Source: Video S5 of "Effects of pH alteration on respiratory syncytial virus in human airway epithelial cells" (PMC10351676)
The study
The authors grow primary human airway epithelial cells from healthy, nonsmoking donors, submerged or at air-liquid interface, infect them with GFP-labelled respiratory syncytial virus, and test Optate, an alkaline glycine-based buffer (120 mM, target pH 9.8) designed for inhalation, against PBS.

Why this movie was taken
It belongs to a series on ciliary motion, with one clip before Optate (S1) and others labelled 30 min, 1, 2, 3, 4, 6 and 8 h with Optate. This is the 3 h clip. It is a single greyscale view with no visible fluorescent marker; the orange patches near the top are not explained. The paper does not describe how the series was filmed. The cells are presumably cultured airway epithelium, but donor, culture format, infection status, dose, magnification, frame rate and scale are not stated. No clock or scale bar is visible in the frames supplied. About half of the frames are duplicates.

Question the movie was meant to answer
What is the ciliary motion like at the 3 h time point with Optate?

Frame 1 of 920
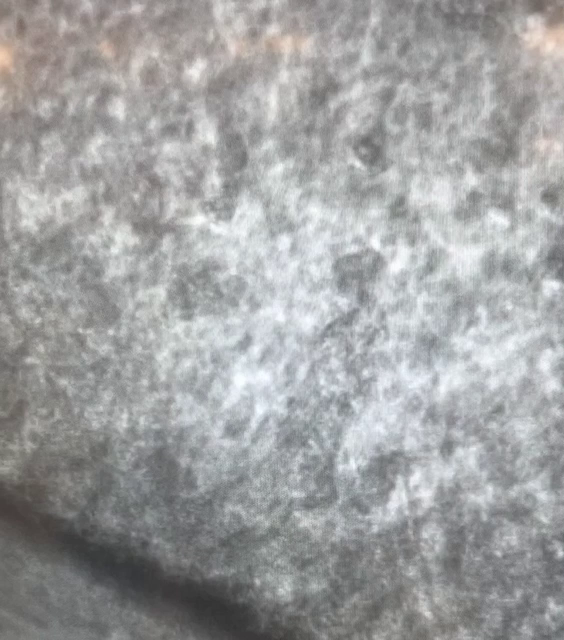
The system is probably a sheet of cultured human airway epithelium, photographed 3 h into the Optate series to ask whether its cilia still beat. In a differentiated culture, ciliated cells each carry a couple of hundred motile cilia among mucus-secreting cells, with basal cells beneath as progenitors. Axonemal dyneins use ATP to slide microtubule doublets, bending each cilium several to about twenty times a second, and coordinated strokes move the overlying mucus. In other airway work, a modest rise in intracellular pH speeds beating and acidification slows it. An alkaline glycine buffer could therefore stimulate cilia, leave them unchanged, or injure the cells if the pH stress outlasts their buffering by bicarbonate and ion transport.

At this moment the sheet looks dense and largely continuous, its unstained surface refracting light into a fine mottled texture with no obvious widespread detachment. A few rounded darker bodies, one with a bright centre, could be rounded or shed cells, mucus or secretory cells; the frame cannot separate these. The dark band cutting off one corner may be a fold or the culture's edge. Individual cilia are not resolved, and a still cannot show beating, so ciliary activity remains open until later frames reveal local, repeated flicker.

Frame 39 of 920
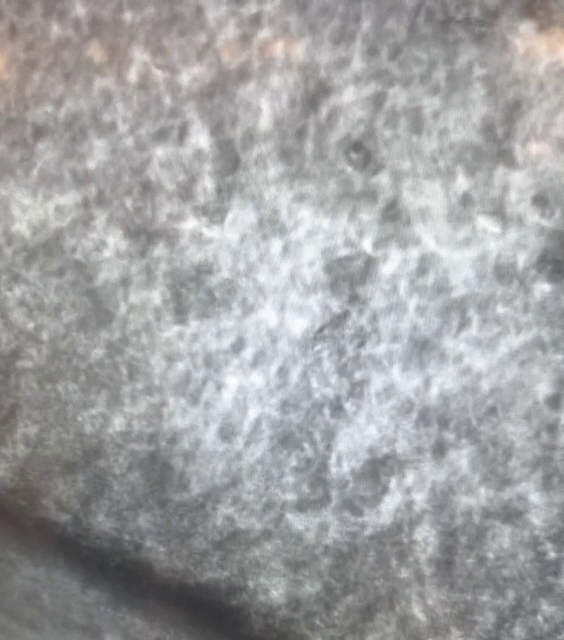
The epithelium's cilia are probably beating in two places, while the cell layer itself holds together. Between a wedge-shaped cleft and the dark band across the corner, the pale borders and dark compartments rock about their places with a steady rhythm, returning to the same arrangement about every 18 frames, so roughly two cycles fit here. Around a ring-shaped area elsewhere in the layer, a faster flicker repeats about every 10 frames. Once the shared movement of the view is allowed for, the rhythm stays local and neighbouring cells do not follow it, as expected if patches of ciliated cells drive the surface above them. The cilia themselves are not resolved.

No cell is seen detaching or rounding up. The rounded body with the bright centre, the larger dark body below it and the bright flake nearby keep nearly the same spacing, so they are probably embedded in the sheet or held in adherent mucus. This weakens the idea of loose shed cells, which a strong ciliary current would be expected to carry across their neighbours. Cilia can beat beneath anchored mucus, or with strokes too poorly aligned to produce net flow, so the lack of transport does not contradict the rhythm.

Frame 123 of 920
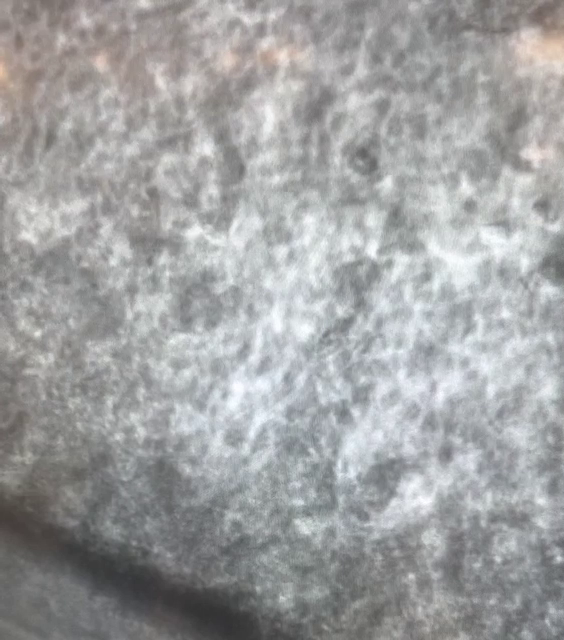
The rhythmic patch between the cleft and the dark band keeps going, probably driven by beating cilia: its compartment borders rock back and forth in place about every 17 to 18 frames, close to five cycles over this interval. The neighbouring cells lack this rhythm, so movement of the view cannot explain it.

The rest of the epithelium behaves as one anchored sheet. The bright-centred body, the dark body below it and the bright flake keep their spacing, with no clear detachment or sustained transport across the surface. Beating without transport would fit tethered mucus or strokes that are not aligned across the culture.

A second change is not rhythmic. Beside the large dark mass beyond the flake, a small, irregular dark strand becomes clear by about frame 81 and is still there at the end, while its neighbours hold position. It is probably a bit of mucus or debris shifting on the surface. Cilia beneath could tug such a strand, but slow fluid drift or a slight focus change could also reveal it.

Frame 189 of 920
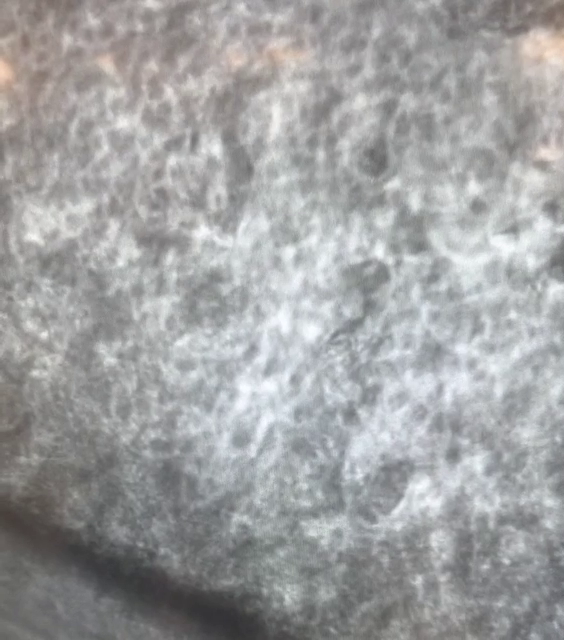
The patch between the cleft and the dark band goes on rocking in place, about four cycles here and roughly one every 16 frames, so its cilia are probably still beating while the sheet around it stays continuous and anchored.

The small strand beside the dark mass beyond the flake behaves differently. It hangs away from the mass through about frame 145, then by frame 156 lies closer to it in a more sideways, kinked form, while the surrounding landmarks keep their spacing. It is probably mucus or debris tethered at one end. Its changed posture suggests a local push, from cilia beneath or from fluid drift, but one shift without a repeated return is not a ciliary rhythm.

Elsewhere, pale outlines around small darker compartments gradually sharpen, probably cell borders or apical surfaces in a close-packed epithelium. Because this happens broadly as the bright-centred body loses its pale core, a focus change explains it better than cell remodelling. That bright core was therefore probably at least partly optical, and a poor clue to cell type or health.

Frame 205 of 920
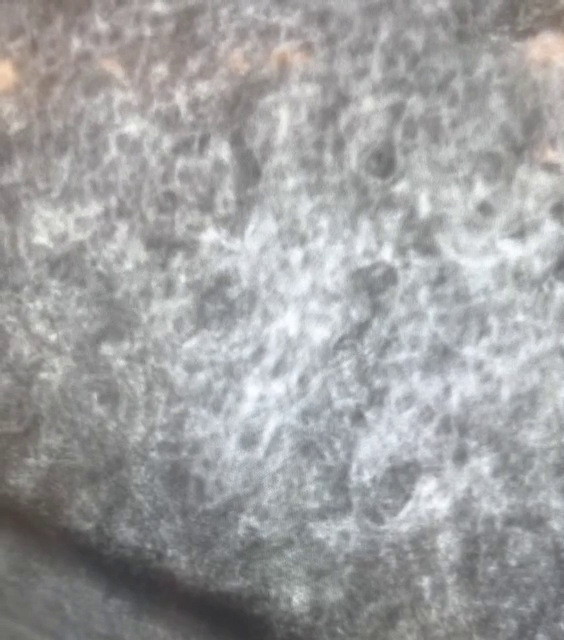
The rhythmic patch between the cleft and the dark band completes only about one cycle in this short interval, rocking out and back in step with its earlier rhythm, so its cilia are probably still beating.

The epithelium stays anchored, with no cell seen shedding and nothing carried across its surface. The dark mass and its strand move together with their neighbours, so this is movement of the whole view. The strand keeps roughly the kinked posture it had taken up by frame 156, and neither swings back nor advances. A mucus or debris thread pushed once and then held, perhaps by its own stickiness, would behave this way. Any cilia beneath it are not producing a sweep large enough to see in these frames.

The dark rounded body beside the bright flake gradually gains a clearer pale rim, and a pale spot nearby sharpens too. Because several structures sharpen together, a continuing focus change is likelier than swelling or mucus release, so the rim is poor evidence of alkaline injury.

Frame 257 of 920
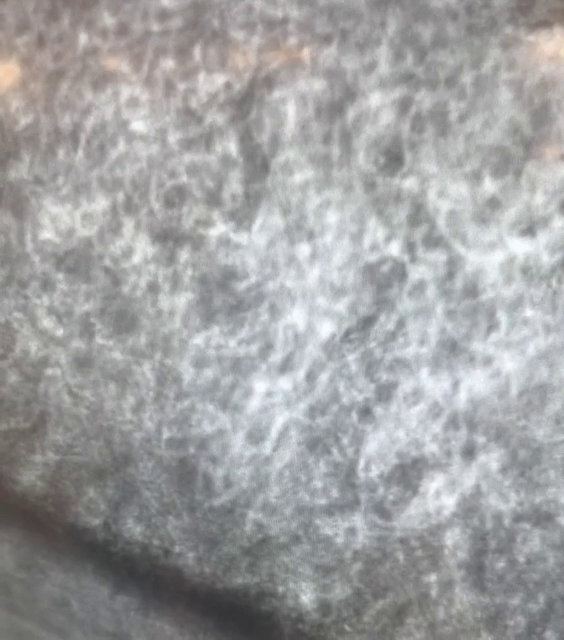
Cilia are probably still driving the patch between the cleft and the dark band, which rocks through about three more cycles, one every 17 frames, while the cells around it hold still relative to one another. The epithelium otherwise remains a continuous, anchored layer, and no cell visibly leaves it.

At the far side of the layer, the dark mass, its strand and the rounded dark body on the mass's other side are carried toward the edge of the view by the shared movement, and are mostly cut off by frame 257. The strand still trails obliquely from what remains of the mass. Its apparently narrower, straighter form by about frames 240 to 248 may therefore owe as much to this cropping and to softer focus as to cilia or fluid drawing out a mucus thread. The rounded body's crisp rim, last clear near frame 205, likewise goes mainly because the body is leaving view, so its loss says nothing about swelling or secretion.

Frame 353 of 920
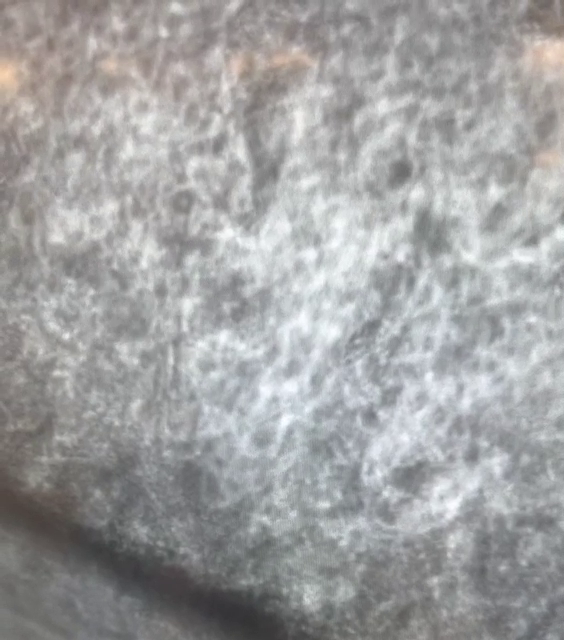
The patch between the cleft and the dark band keeps its ciliary-type rhythm, rocking about six times at one cycle per 16 or so frames, with no sign of stopping. The epithelium around it stays continuous and anchored.

One small area changes steadily in one direction. Between the formerly bright-centred body and the larger dark body below it, a faint dark zone condenses into a compact patch, distinct by about frame 305 and darkest by frames 337 to 353, partly interrupting the pale curve that leads to the flake. Mucus or debris could be collecting there, perhaps drawn together by cilia or slow flow, but no particle is seen travelling into it.

A focus shift is at least as likely, because the formerly bright-centred body becomes more uniformly dark over the same frames, while the larger body loses its pale rim. Straight, parallel lines also emerge across another part of the layer; they are probably scratches in the culture support or stretched mucus rather than cilia, which are far too short. The dark patch itself neither swings nor pulses, so its slow darkening is separate from the beating.

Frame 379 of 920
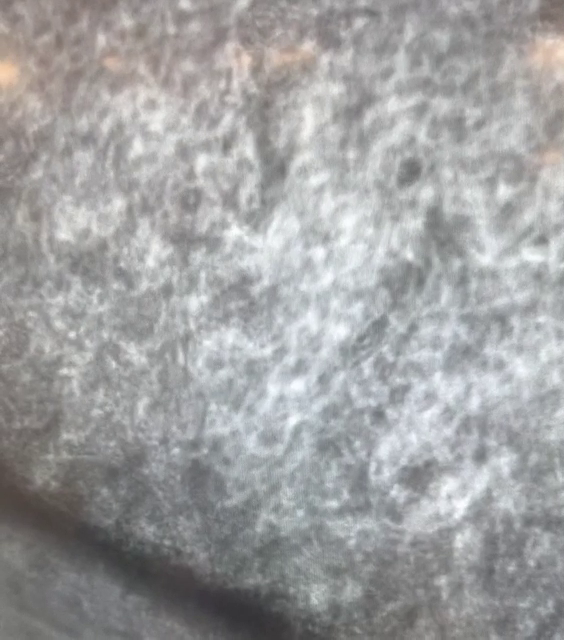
The epithelium stays continuous and anchored, and the dark patch that had been condensing below the formerly bright-centred body starts to disperse. Through about frame 370 it is still compact, but by frame 379 it is paler and less sharply bounded, while the pale curve leading to the flake still bends around it. Collected mucus could be loosening, yet no fragment is seen leaving.

Over the same last frames the rounded body regains a dark rim and a slightly paler interior, and the parallel lines across another part of the layer fade. A focus change through a layered surface of cells and mucus would produce all three at once, so the one-directional darkening noted at frame 353 is now weaker evidence for mucus gathering there.

The rhythmic patch between the cleft and the dark band rocks for one to two more cycles while its neighbours only shift with the view, as continued ciliary beating would make it do.

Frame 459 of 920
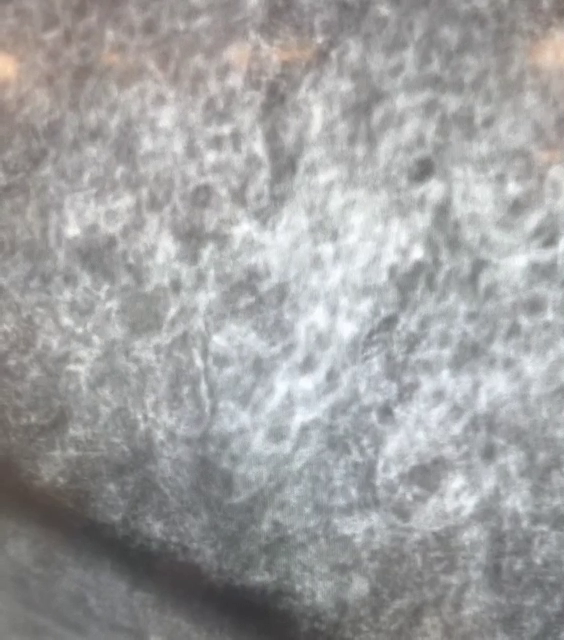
Ciliary beating shows most clearly here. In the patch between the cleft and the dark band, compartment borders swing between two arrangements about every 16 frames, five cycles in all; the look at frames 441 to 443 returns at 457 to 459, while cells beyond the cleft keep still borders. The rocking is small, a fraction of a compartment's width, and nearly in step across several compartments, with no clear travelling wave. Cilia beating together, or cilia shaking one tethered mucus sheet, could give such synchrony.

The cell mosaic also comes into clearer view: by frame 459, pale borders enclose small dark compartments between the ribbed dark structure and the ring-shaped area, and again below the flake. These are probably apical outlines of closely packed cells, which argues against widespread detachment here at 3 h.

The dark patch below the rounded body keeps thinning, from a broad smudge at frame 392 to a narrow streak by about frames 432 to 459. A bright point beside it sharpens by frame 392, is strongest around frames 419 to 446, then dims. Because the borders and a pair of thin pale lines sharpen over the same frames, a focus shift is likelier than mucus dispersing.

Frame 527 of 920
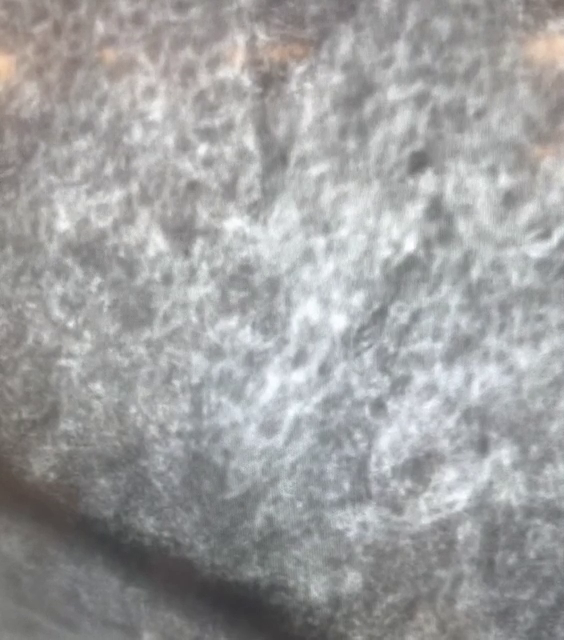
The patch between the cleft and the dark band goes on rocking, about four cycles at one per 15 to 16 frames, so its cilia are probably beating steadily. Yet they are not visibly clearing material, as might happen if the mucus were tethered or strokes were poorly aligned: the dark wedge-shaped cleft, the small dark rounded body across from it, the ribbed structure and the ring-shaped area keep their relative places, and no cell or mucus fragment is seen travelling between them.

The pair of thin pale lines fades from about frame 470 and is lost by frame 493, while some of the pale cell outlines near it soften. Over the same frames the edges of the cleft become somewhat crisper. Opposite changes in different places suit a focal plane moving through an uneven layer of cells and mucus better than strands dissolving or junctions opening. The weaker outlines are therefore not evidence of alkaline injury.

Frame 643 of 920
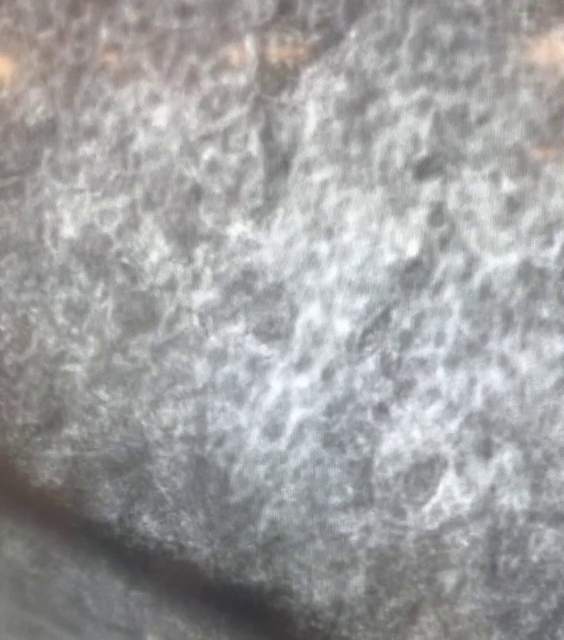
The epithelium stays anchored while surface relief, probably mucus or folds over the cells, changes appearance in two places. A dark slit with a pale lip, at the outer end of the pale curve, persists through frame 585 and is lost by frame 604, as the curve becomes a smoother, more continuous arc. In the ring-shaped area, the mottled centre gives way to a clearer oval bordered by a bright streak by frames 624 to 643.

Mucus could be relaxing or sliding over these contours, perhaps pushed by cilia, but no material is seen travelling between them. The dark rounded body across from the cleft also looks flatter and less compact by frame 643, so a shifting focal plane probably explains much of this, and cell swelling or rupture need not be invoked.

The ribbed structure keeps its place and its slanted ridges, without a repeated swing. The patch between the cleft and the dark band, by contrast, rocks through about eight cycles, one every 15 frames. Its beat is now slightly quicker than the 17 to 18 frames per cycle at the start, so the cilia there are probably active and not running down.

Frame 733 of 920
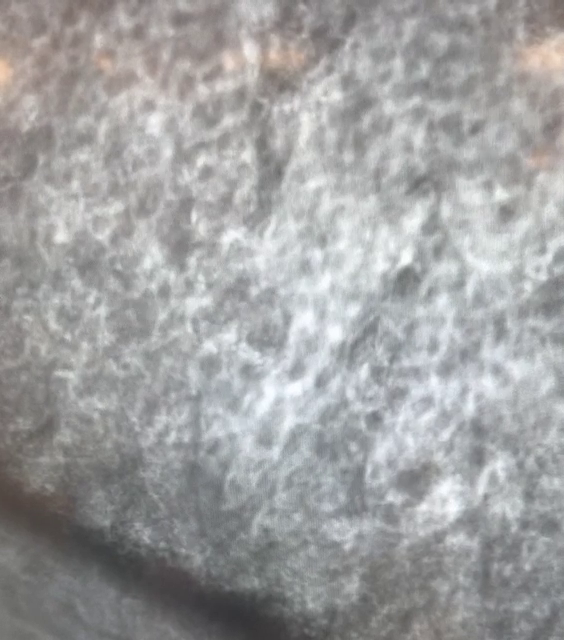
The epithelium remains anchored and close-packed, while the relief over it, probably mucus or folds, changes appearance again without visible transport. In the ring-shaped area, the oval that was clear at frame 643 loses its outline, and by frame 733 its centre is a smaller dark patch beside a broad, diffuse bright one. At the outer end of the pale arc, a knot of small bright loops emerges by about frame 718, so the smoother arc noted at frame 643 was not a lasting rearrangement.

Cilia could be reshaping soft mucus here, but the ribbed structure's ridges also blur after about frame 673, while the dark spot beside the bright flake becomes more compact. More rounded dark compartments, probably cell apices, stand out elsewhere too. Opposite changes across the layer again favour a shifting focal plane over swelling or secretion.

The patch between the cleft and the dark band keeps rocking, about six cycles at one per 15 frames, and a faster, fainter rhythm near 10 frames per cycle persists around the ring-shaped area. No cell detaches, so the layer looks structurally intact and locally ciliated and beating at 3 h.

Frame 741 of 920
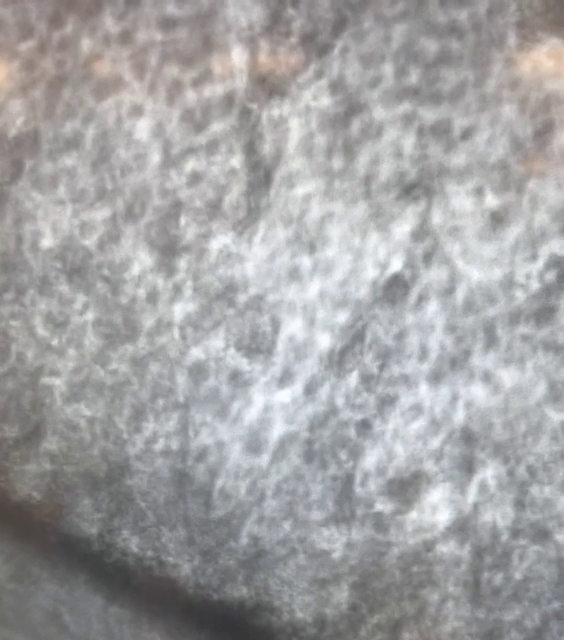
The epithelium did not visibly reorganise over these few frames. The cleft, the dark spot beside the flake, the ribbed structure and the dark-centred ring-shaped area all shift together by nearly the same amount, mostly between frames 736 and 740. A camera or stage drift explains this better than mucus transport, because cilia would move mucus past the anchored cells instead of carrying the whole layer with it.

The dark spot beside the flake keeps its compact outline and the knot of bright loops at the outer end of the pale arc persists, so both outlast this movement and are probably adherent mucus or part of the surface relief. The rhythmic patch between the cleft and the dark band can pass through only about half a cycle here. It reaches one extreme of its rocking near frame 739, in step with its earlier rhythm, so nothing suggests that the cilia have stopped.

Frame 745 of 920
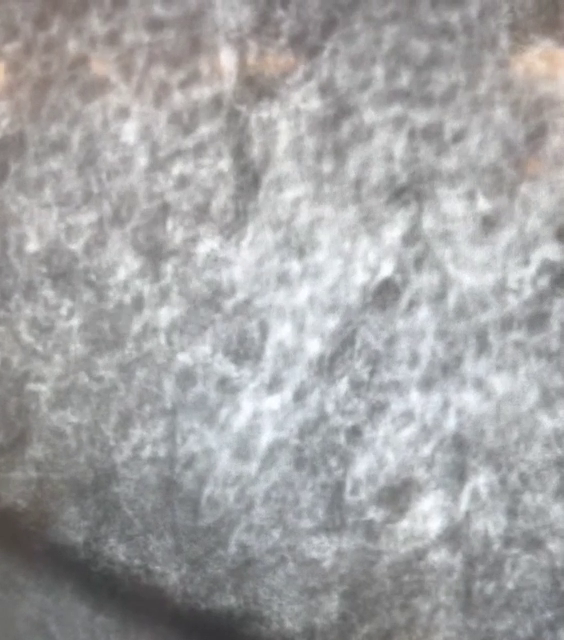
The epithelium did not visibly change over these four frames. The cleft, the dark spot beside the flake, the ring-shaped area and the close-packed cell outlines continue the joint drift noted at frame 741 and nearly keep their spacing. The dark band across the corner travels with them, so it probably belongs to the culture and is not a shadow fixed in the optics. In another clip of the series a similar band borders a streaked area without cells, so it is probably the edge of the culture.

Much of the coarser mottling beside the cleft and around the granular dark patch below it can be recognised from frame to frame once this drift is allowed for. That texture is therefore probably cell borders and adherent mucus, not moving cilia. The rhythmic patch toward the dark band covers only a fraction of a cycle here, too little to judge its beat from these frames alone.

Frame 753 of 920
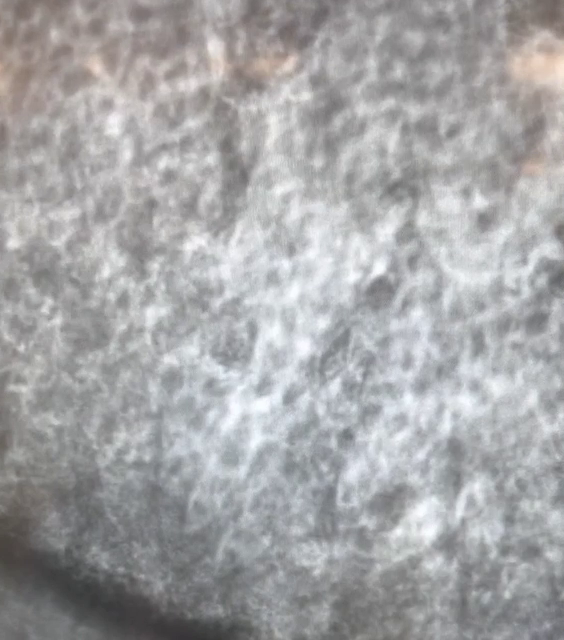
The epithelium holds together as one layer, although its parts no longer shift equally. Cells in the rhythmic patch near the dark band move most, the cleft and the granular dark patch somewhat less, the dark spot beside the flake about half as far as that patch, and the pale arc about a quarter as far. A sheet contracting or being pulled could give such a gradient. However, the shift changes smoothly from one side of the layer to the other, with no torn border, new gap or squeezed cells, so a small change in magnification or viewing angle is likelier than tissue strain. The drift of frames 741 to 745 has therefore become more uneven.

Within the region that moves most, the close-packed outlines, probably cell apices, and the bright mucus-like fleck among them travel together and stay recognisable. Ciliary transport would be expected to slide loose mucus past the cells, and none does. The rhythmic patch swings from one extreme near frame 747 to the other near frame 751, about half a cycle on top of the drift, so beating probably continues.

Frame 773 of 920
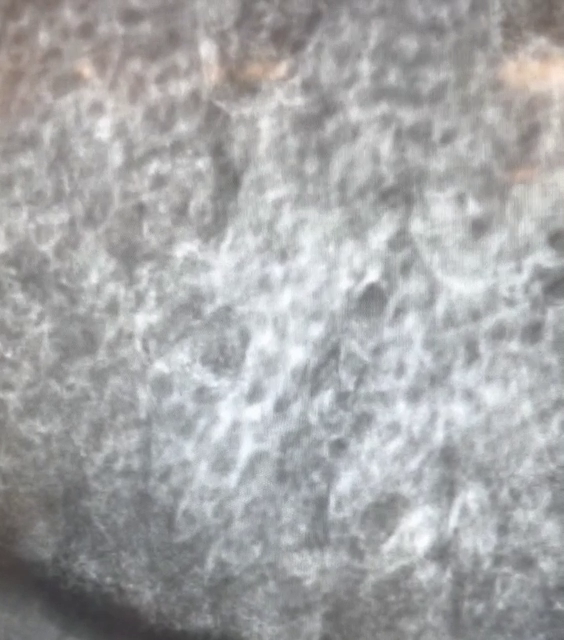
The epithelium remains one anchored layer, and its parts now shift by more similar amounts than at frame 753. The cleft, the granular dark patch, the dark spot beside the flake and the pale arc all move roughly the same way, without a tear or new gap. A contracting sheet would be expected to keep deforming, so this further favours a change of view over tissue strain.

The dark spot becomes darker and more evenly shaded from about frame 763, with a crisp bright cap on its upper edge. A domed cell or mucus droplet, bending light like a small lens, could produce that pairing. The neighbouring ribbed structure loses most of its ridges over the same frames, leaving a dark oblique strip. Its ridges were therefore probably surface relief seen at one focus, and neither change need mean swelling or mucus release.

Neither structure swings back and forth and no mucus travels past them. The patch between the cleft and the dark band does swing, reaching opposite extremes near frames 759 and 769, as its beating cilia would continue to make it do.

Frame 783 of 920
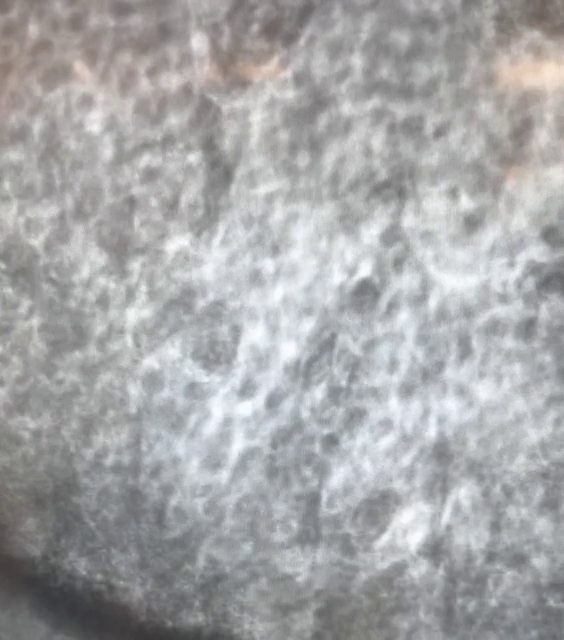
The epithelium stays anchored and close-packed, and its surface relief partly returns to an earlier look. The ribbed structure, reduced to a plain oblique strip by frame 773, shows narrow dark and pale ridges again by frames 780 to 783, while the dark spot beside the flake keeps its bright cap but becomes slightly paler. Ridges that fade and come back in place fit a mucus or cell-surface fold passing through focus better than mucus dissolving and re-forming. A rounded dark compartment just beyond the capped spot also gains a clearer outline, probably a cell apex coming into focus.

The cleft, granular patch and pale arc shift together, so no mucus is seen sliding past the cells. Fine, regular vertical lines cross the tissue around the capped spot, strongest through frame 776; they are probably the pattern of a display being filmed, as another clip of the series shows the microscope's screen frame. They could mimic ciliary shimmer there. The rhythmic patch near the dark band is a different matter, because its rocking stays with the same cells as the view slides; about two thirds of a cycle passes here.

